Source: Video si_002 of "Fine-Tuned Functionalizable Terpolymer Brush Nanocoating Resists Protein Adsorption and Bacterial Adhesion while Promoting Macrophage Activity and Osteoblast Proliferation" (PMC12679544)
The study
The authors make polymer brush coatings with different monomer ratios on glass and other substrates, and test how proteins, bacteria, macrophages and osteoblast-like cells interact with them.

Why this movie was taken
It is the noncoated glass condition of the macrophage experiment; two companion videos show coated glass. Staphylococcus epidermidis (ATCC 35984) was allowed to adhere to the glass for 15 min in a microfluidic chamber, to mimic contamination during surgery. J774A.1 murine macrophages (2.5 × 10^6 per mL) were then introduced, and both were kept together in serum-containing culture medium at 37 °C. Single panel, bright-field, 40× objective, with no fluorescent marker, so grey levels report no specific molecule. Individual cells are not labelled in the frames. One image per min for 120 min (121 frames); no clock is printed. Scale bar 50 µm.

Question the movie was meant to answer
How do the macrophages behave on noncoated glass carrying bacteria, in shape, movement and interaction with the bacteria?

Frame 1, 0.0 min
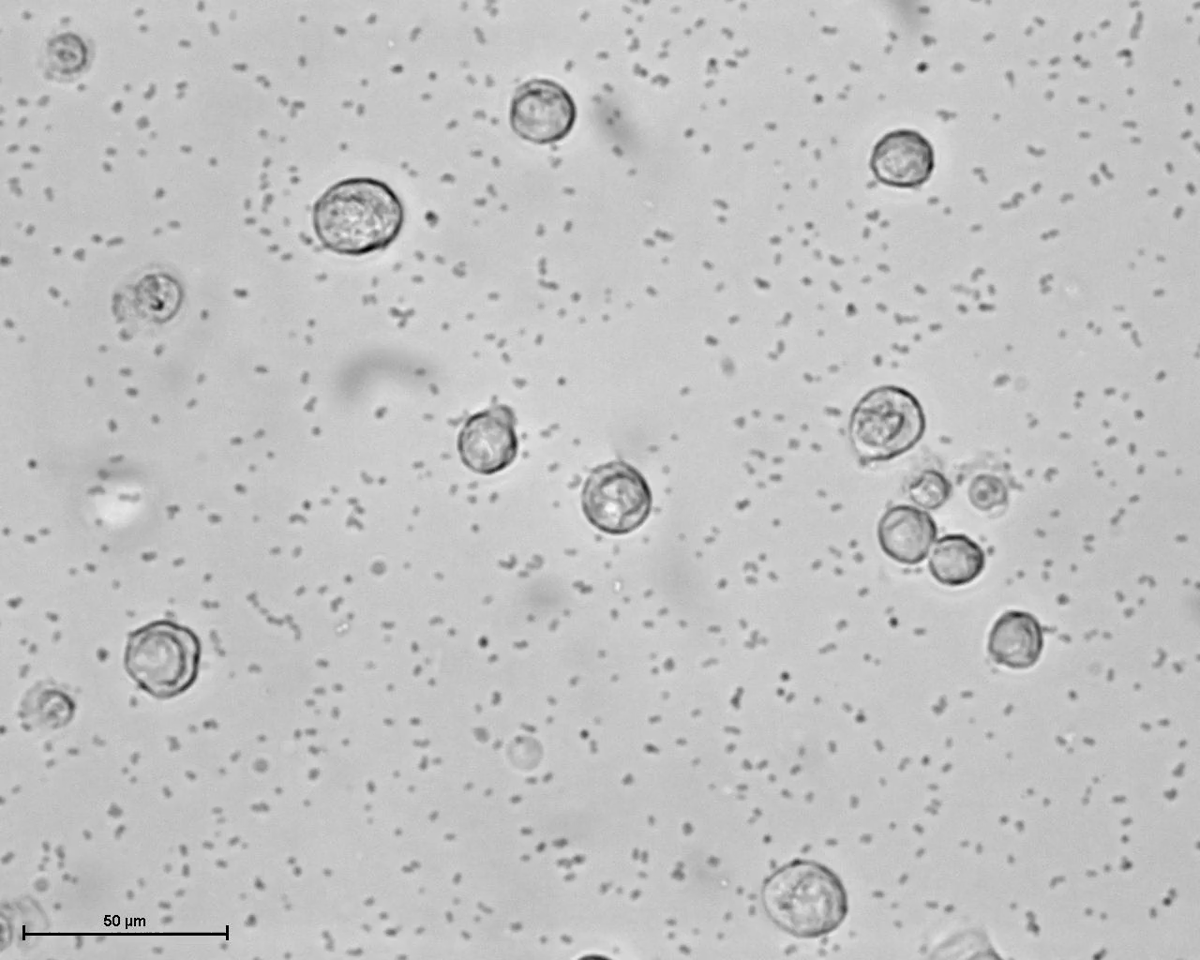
The system is a small contest on bare glass between an immune cell and a contaminant. *S. epidermidis*, a non-motile coccus, has had 15 min to attach, and its cells are spread across the surface mostly singly, in pairs and in small clumps, with few large aggregates and so no sign of biofilm yet. J774A.1 macrophages have just settled among them. In other work, such cells attach through integrins to serum proteins adsorbed on glass, push out actin-driven lamellipodia and crawl. J774A.1 cells can take up staphylococci already attached to glass within 120 min (PMC3716708); engulfed bacteria are enclosed in phagosomes that acidify and fuse with lysosomes. The movie tests whether uncoated glass lets them spread, search and clear.

At present almost all the macrophages are still close to their suspended shape: rounded, about 13–22 µm across, with smooth, sharp margins and at most a small bulge or point on a few. One at the lower edge, partly out of view, already carries a thin, folded sheet, so spreading has begun in at least one cell. Bacteria lie right beside several cells, but the lawn between them is largely intact, with no cleared tracks. Granules and vesicles inside the macrophages cannot be told from ingested cocci without a marker. A few smaller, ragged bodies of about 10 µm, fringed with debris, are probably damaged or dying cells.

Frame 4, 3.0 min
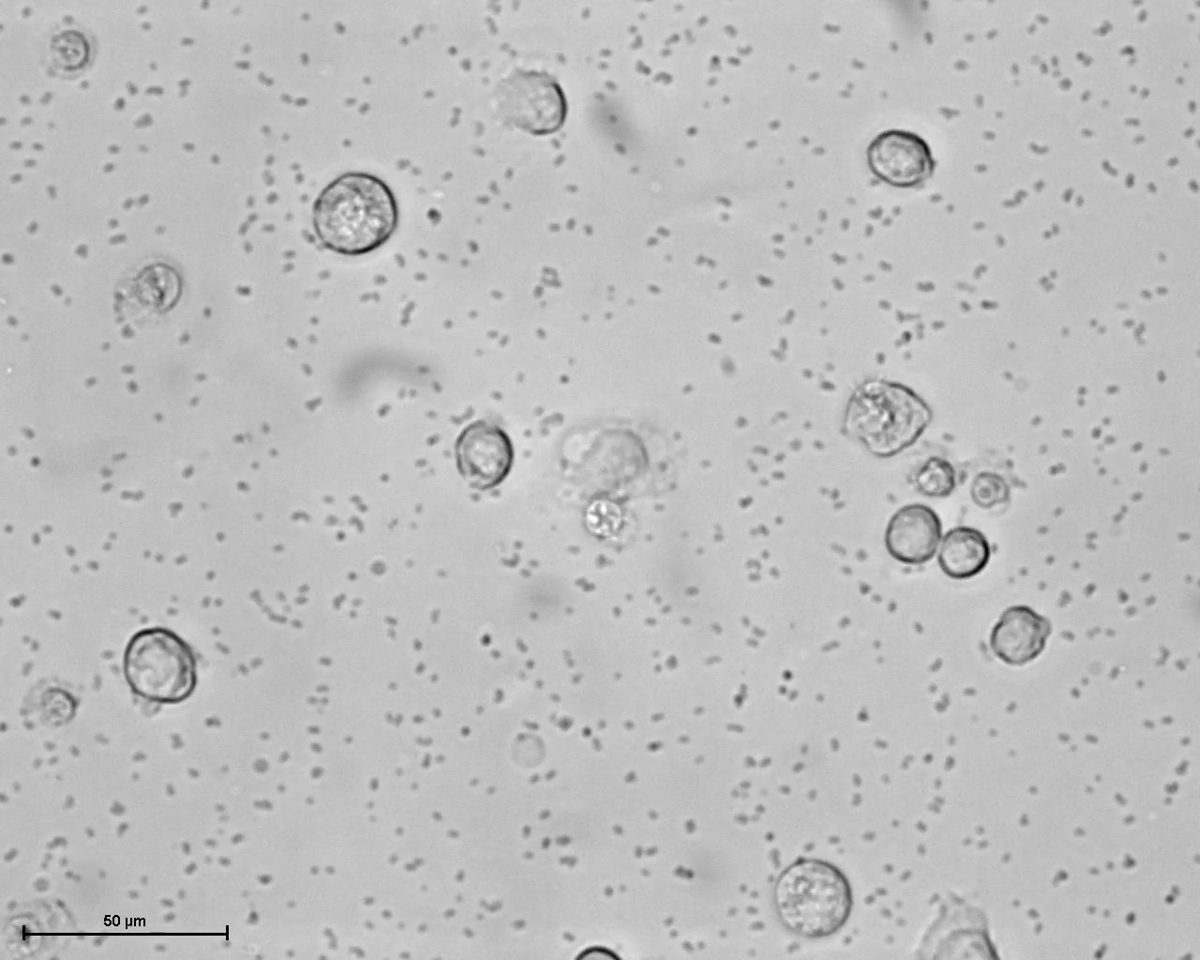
The macrophages are leaving their suspended shape one at a time, not together. Next to the small cell cluster, one cell changes from oval to angular and pushes a point to one side while its granules sit toward the other, as if it is gripping the glass and starting to polarise, probably through local actin assembly. The lower-edge macrophage lifts its thin, jagged sheet further among the cocci. Most others stay round, and one on the opposite side of the field even loses its folded margin.

The central macrophage changes most abruptly. It is still compact at 1 min, with a faint halo and a bright, still blurred granular body at its edge; by 2 min it is a pale, vesicle-bearing sheet about 30 µm wide. It may have spread very fast, but losing its sharp, refractile rim within a minute also fits membrane rupture. The bright body arrives while the cell is still compact and comes into focus a minute later, so it is more likely a dead cell or fragment settling from the medium than material shed by the flattening cell. The uppermost macrophage has begun a similar one-sided fading by 3 min. Recovery of an active edge and crawling would favour spreading.

The bacteria remain scattered, with no clear uptake yet.

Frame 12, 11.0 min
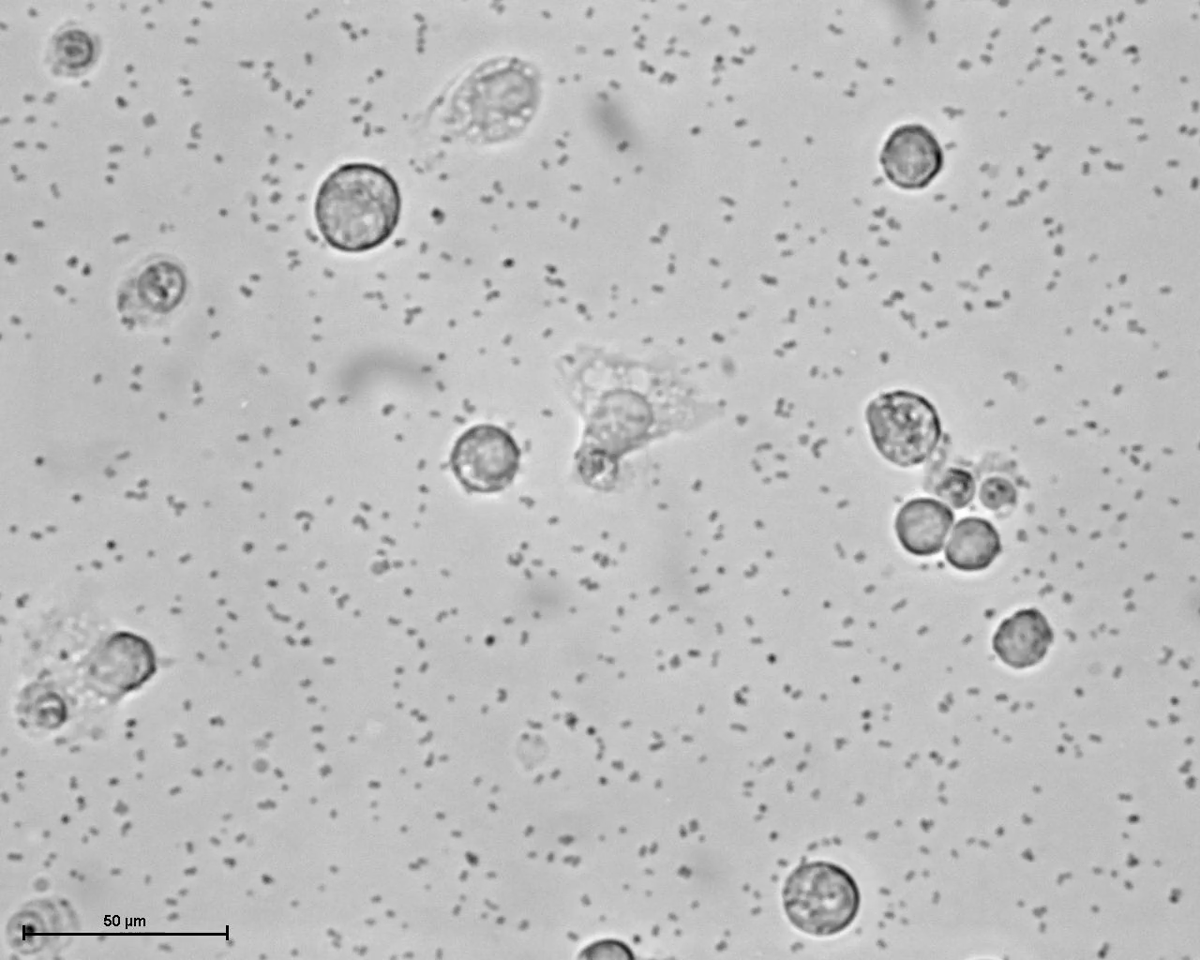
The macrophages that grip the glass are now spreading and polarising. The central cell has turned from a diffuse sheet into a broad, vesicle-rich front with a pointed side extension and a narrow rear. Its central cell body, probably holding the nucleus, has advanced about 9–10 µm in 8 min. This argues against the membrane rupture I considered earlier: the cell is alive, probably pushing forward by actin assembly while myosin pulls in the rear. The granular body follows at its rear, so it is probably bound to the cell.

Spreading starts abruptly but can reverse. The lower-left macrophage is compact at 4 min, but by 6 min a thin sheet reaches toward the small ragged body beside it, and the cell body then follows. The uppermost cell flattens by 6 min, then elongates with a trailing tail. The lower-edge macrophage does the opposite: it draws in its jagged sheet from 4 min, rounds up and slips out of view by about 10 min.

Most others stay round. The angular cell by the cluster rounds up again by 6 min, so its early polarity was not stable, but at 11 min it leans toward the damaged bodies with a thin granular process.

No coccus can be followed into a macrophage, and the lawn is largely intact.

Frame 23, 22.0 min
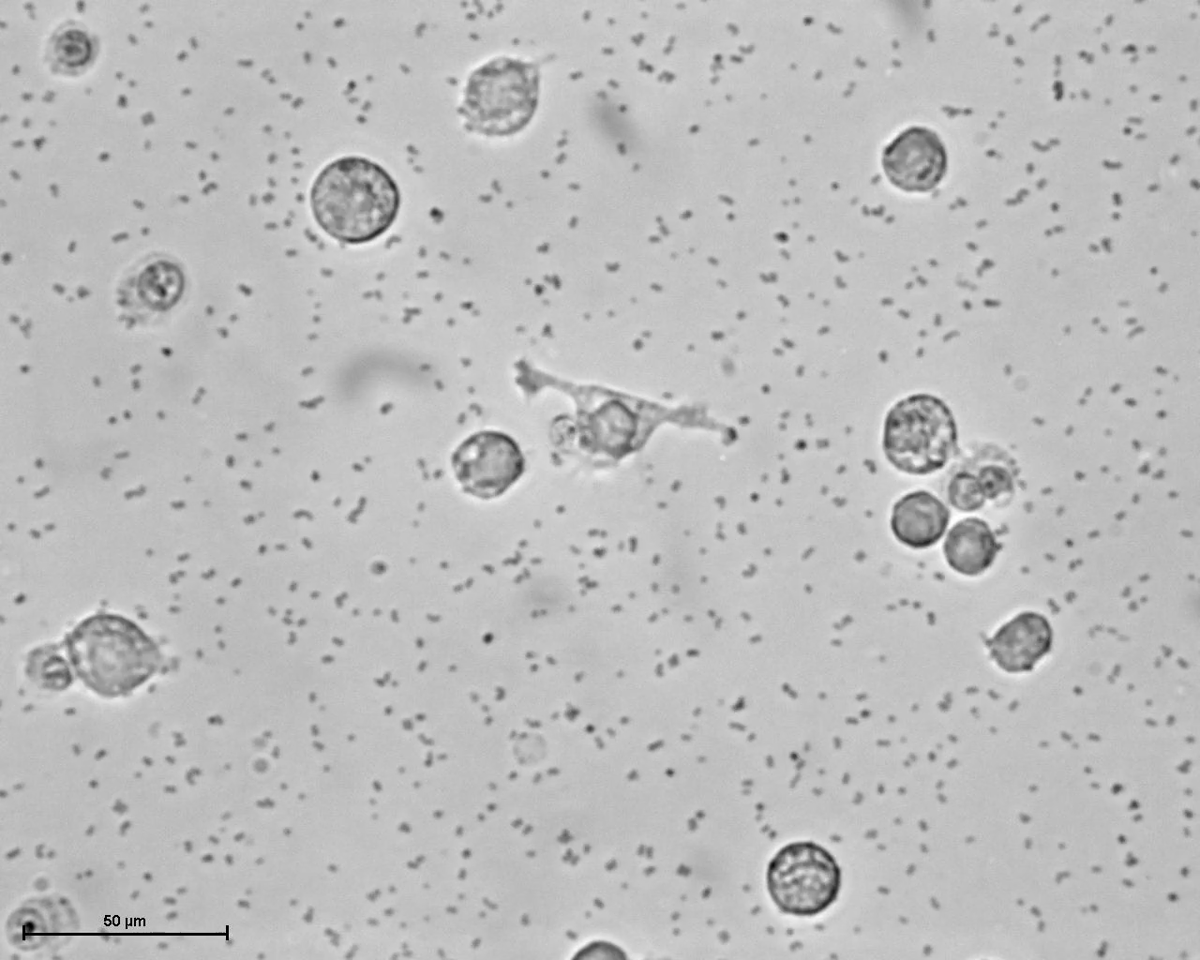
The spread macrophages now pull back or stretch, so spreading on bare glass is reversible in most of them. The central cell's broad front narrows from 15 min and splits into two opposed arms. By 20 min their tips span nearly 80 µm, then shorten to about 55 µm by 22 min, with thicker, darker ends. Its cell body hardly moves, so the earlier advance has stalled. Probably two anchored fronts pull against each other through actomyosin until one or both slip. Fine spikes along its rear look like retraction fibres, and the granular body stays attached.

The cluster macrophage makes its first contact with the damaged bodies. From 12 min a granular lobe reaches down to the nearer one, touches it by 13–14 min and is drawn back by about 18–20 min, leaving a round cell. Over the same minutes the two bodies come together, from about 14 to 7 µm apart, so the lobe probably pushed or pulled one; neither is engulfed.

The uppermost cell loses its tail and becomes round and spiky by 15 min. The lower-left cell shifts its sheet to a new side, narrows it by 18 min and is compact by 20 min, still touching the ragged body. Adhesion was probably too weak to hold these sheets.

The central cell's arms reach among cocci, but none is visibly engulfed, and most bacteria remain.

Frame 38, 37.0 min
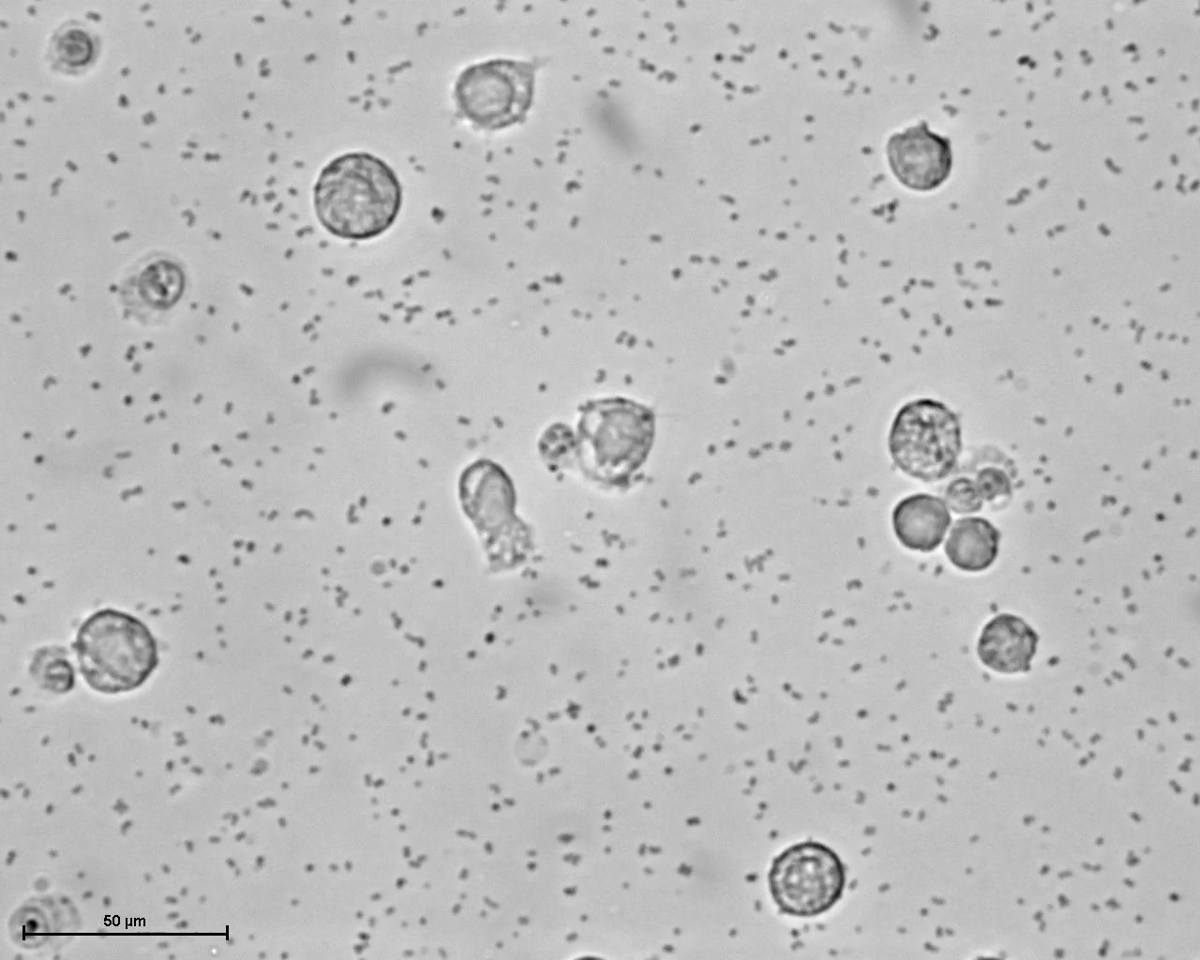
The central macrophage stops stretching between two arms, probes a new direction and then lets go. One arm shortens by 24 min as a faint veil rises beside it, and by 27 min this has become a process about 25 µm long with a thin, spread tip. The other arm is gone by 30 min, and the new process then shortens to nothing by 37 min, leaving a compact, angular cell. So neither front won the tug of war: probably actin could push the sheet out quickly, but adhesions did not mature enough to resist contraction. The granular body is still attached.

Its neighbour now takes its turn. Round until about 27 min, it becomes oval, then pushes out a ruffled, vesicle-rich front, and its body shifts several µm the same way. The lower-left cell rounds further.

Many cocci do not keep their positions, so some are probably loosely held; a local gap is therefore weak evidence of engulfment, and no uptake is resolved.

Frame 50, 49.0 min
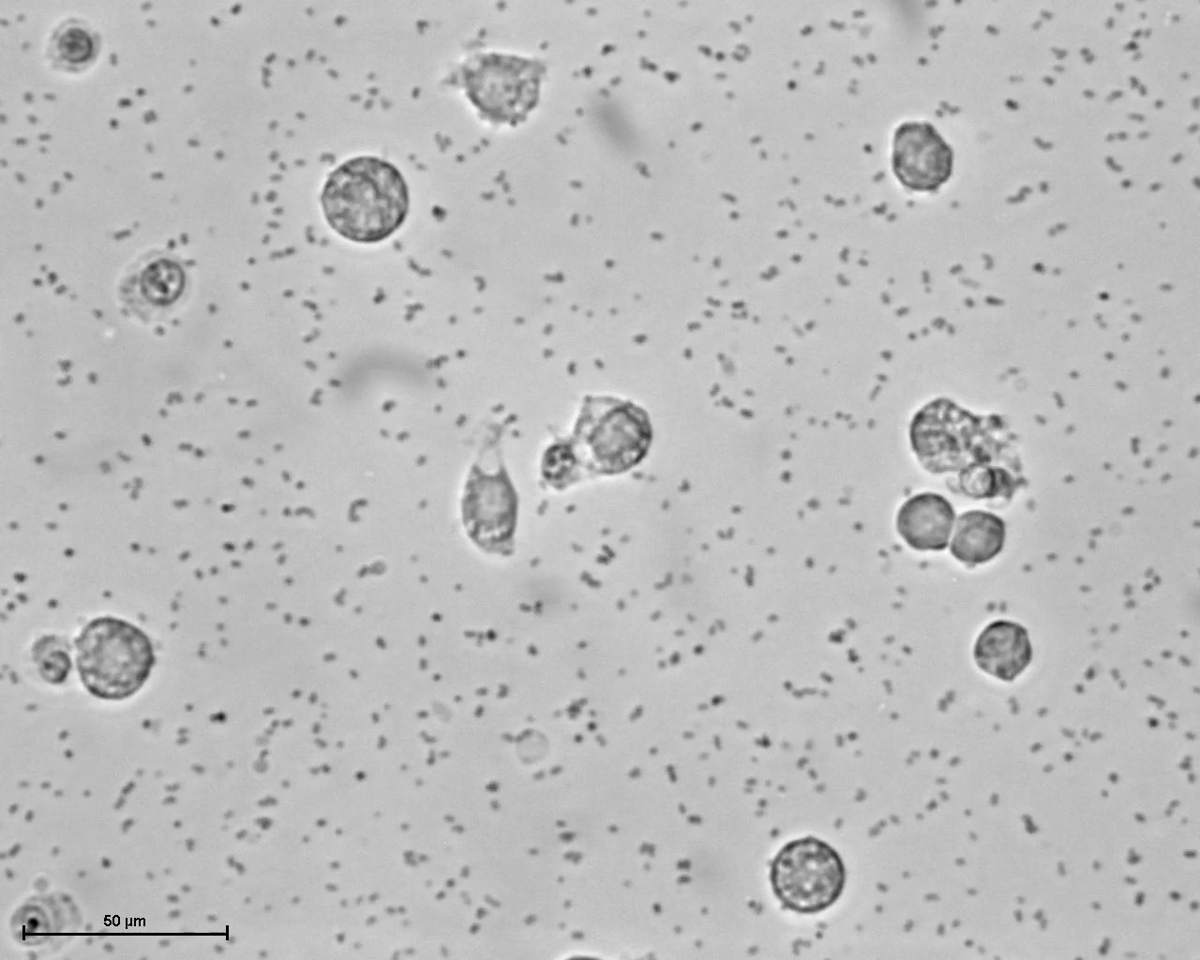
The macrophage in the small cluster turns toward the damaged bodies again, so its clearest engagement is once more with probable dead cells or debris rather than a followed coccus. It is round at 37 min, leans toward them by 43 min and by 49 min has a ragged, granular sheet along them, its body displaced about 5 µm. The pale body is shifted off the two smooth, round cells until it overlaps the ragged one. This could be early efferocytosis, in which macrophages recognise dying cells by exposed phosphatidylserine, but simple adhesion fits too, and engulfment is not seen. Such bodies may therefore occupy macrophages rather than sit passively.

The central cell's neighbour reverses its polarity. Its body follows the ruffled front by about 4 µm, but that front withdraws by about 48 min. Meanwhile a thin process grows from the former rear from 41 min, its tip moving outward by several µm, so it is a new protrusion rather than a stretched tail. The uppermost cell spreads again with jagged margins.

Bacteria remain abundant, with no resolved uptake.

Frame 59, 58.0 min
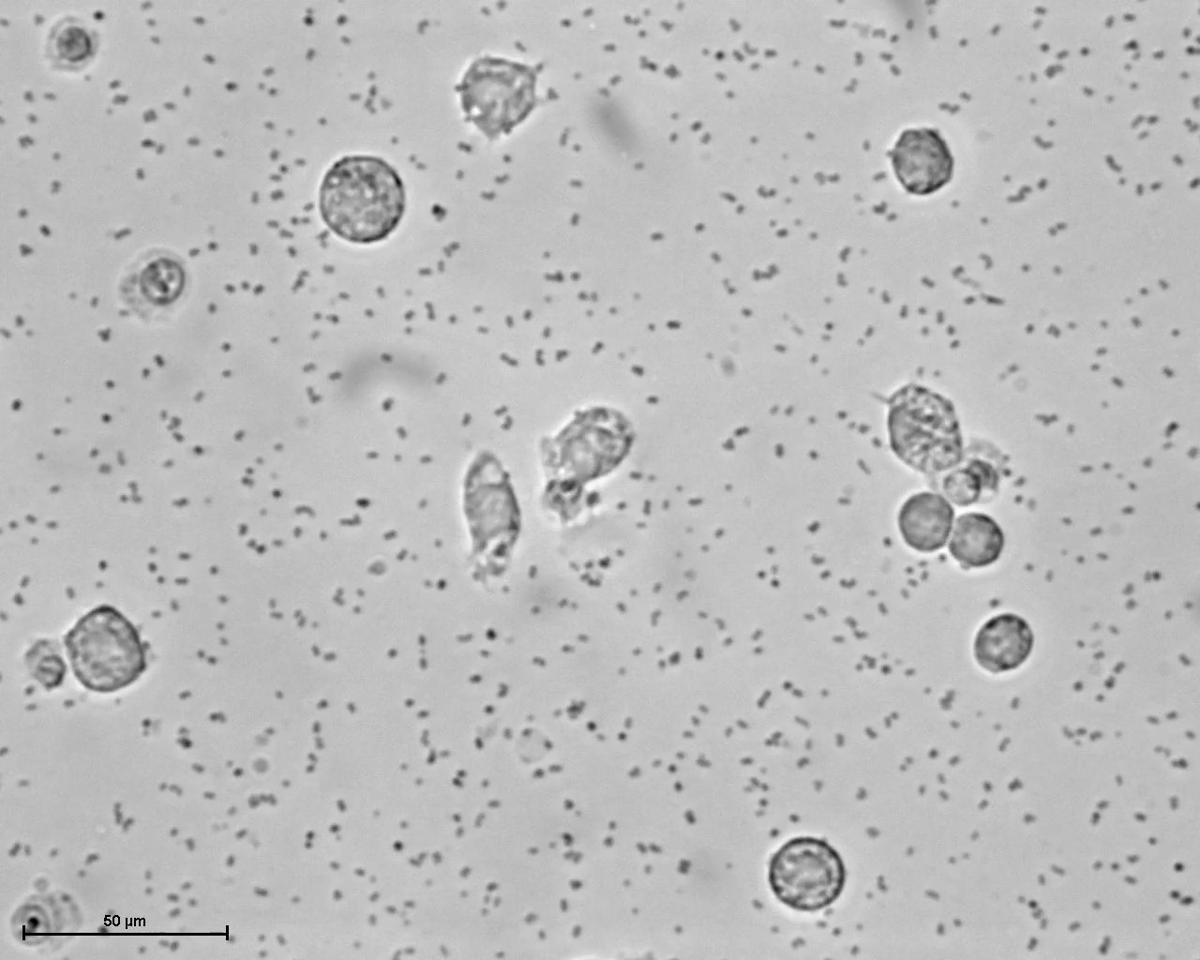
The cluster macrophage draws its sheet back off the damaged bodies without eating them, which weakens my suggestion of early efferocytosis. The granular sheet is withdrawn by about 52–53 min, leaving a rounded cell, and by 58 min it has elongated away from them with a fine spike at the far side, its body back about 5 µm. Its margin still lies against the bodies, which remain outside, so this was probably reversible adhesion or sampling.

The central macrophage repolarises. By 54 min it spreads a thin, jagged sheet toward its neighbour, but by 58 min this has withdrawn and the cell is elongated toward its attached granular body, having moved about 7 µm. The neighbour's new process gains a spread, hooked tip by about 52 min, then is drawn in by 57 min as a ragged, vesicle-bearing end forms at the opposite pole, so this probe failed too. The lower-left cell becomes angular again, perhaps regripping the glass.

These macrophages keep remodelling actin but gain little ground. Cocci remain abundant and continue to shift, with no resolved uptake.

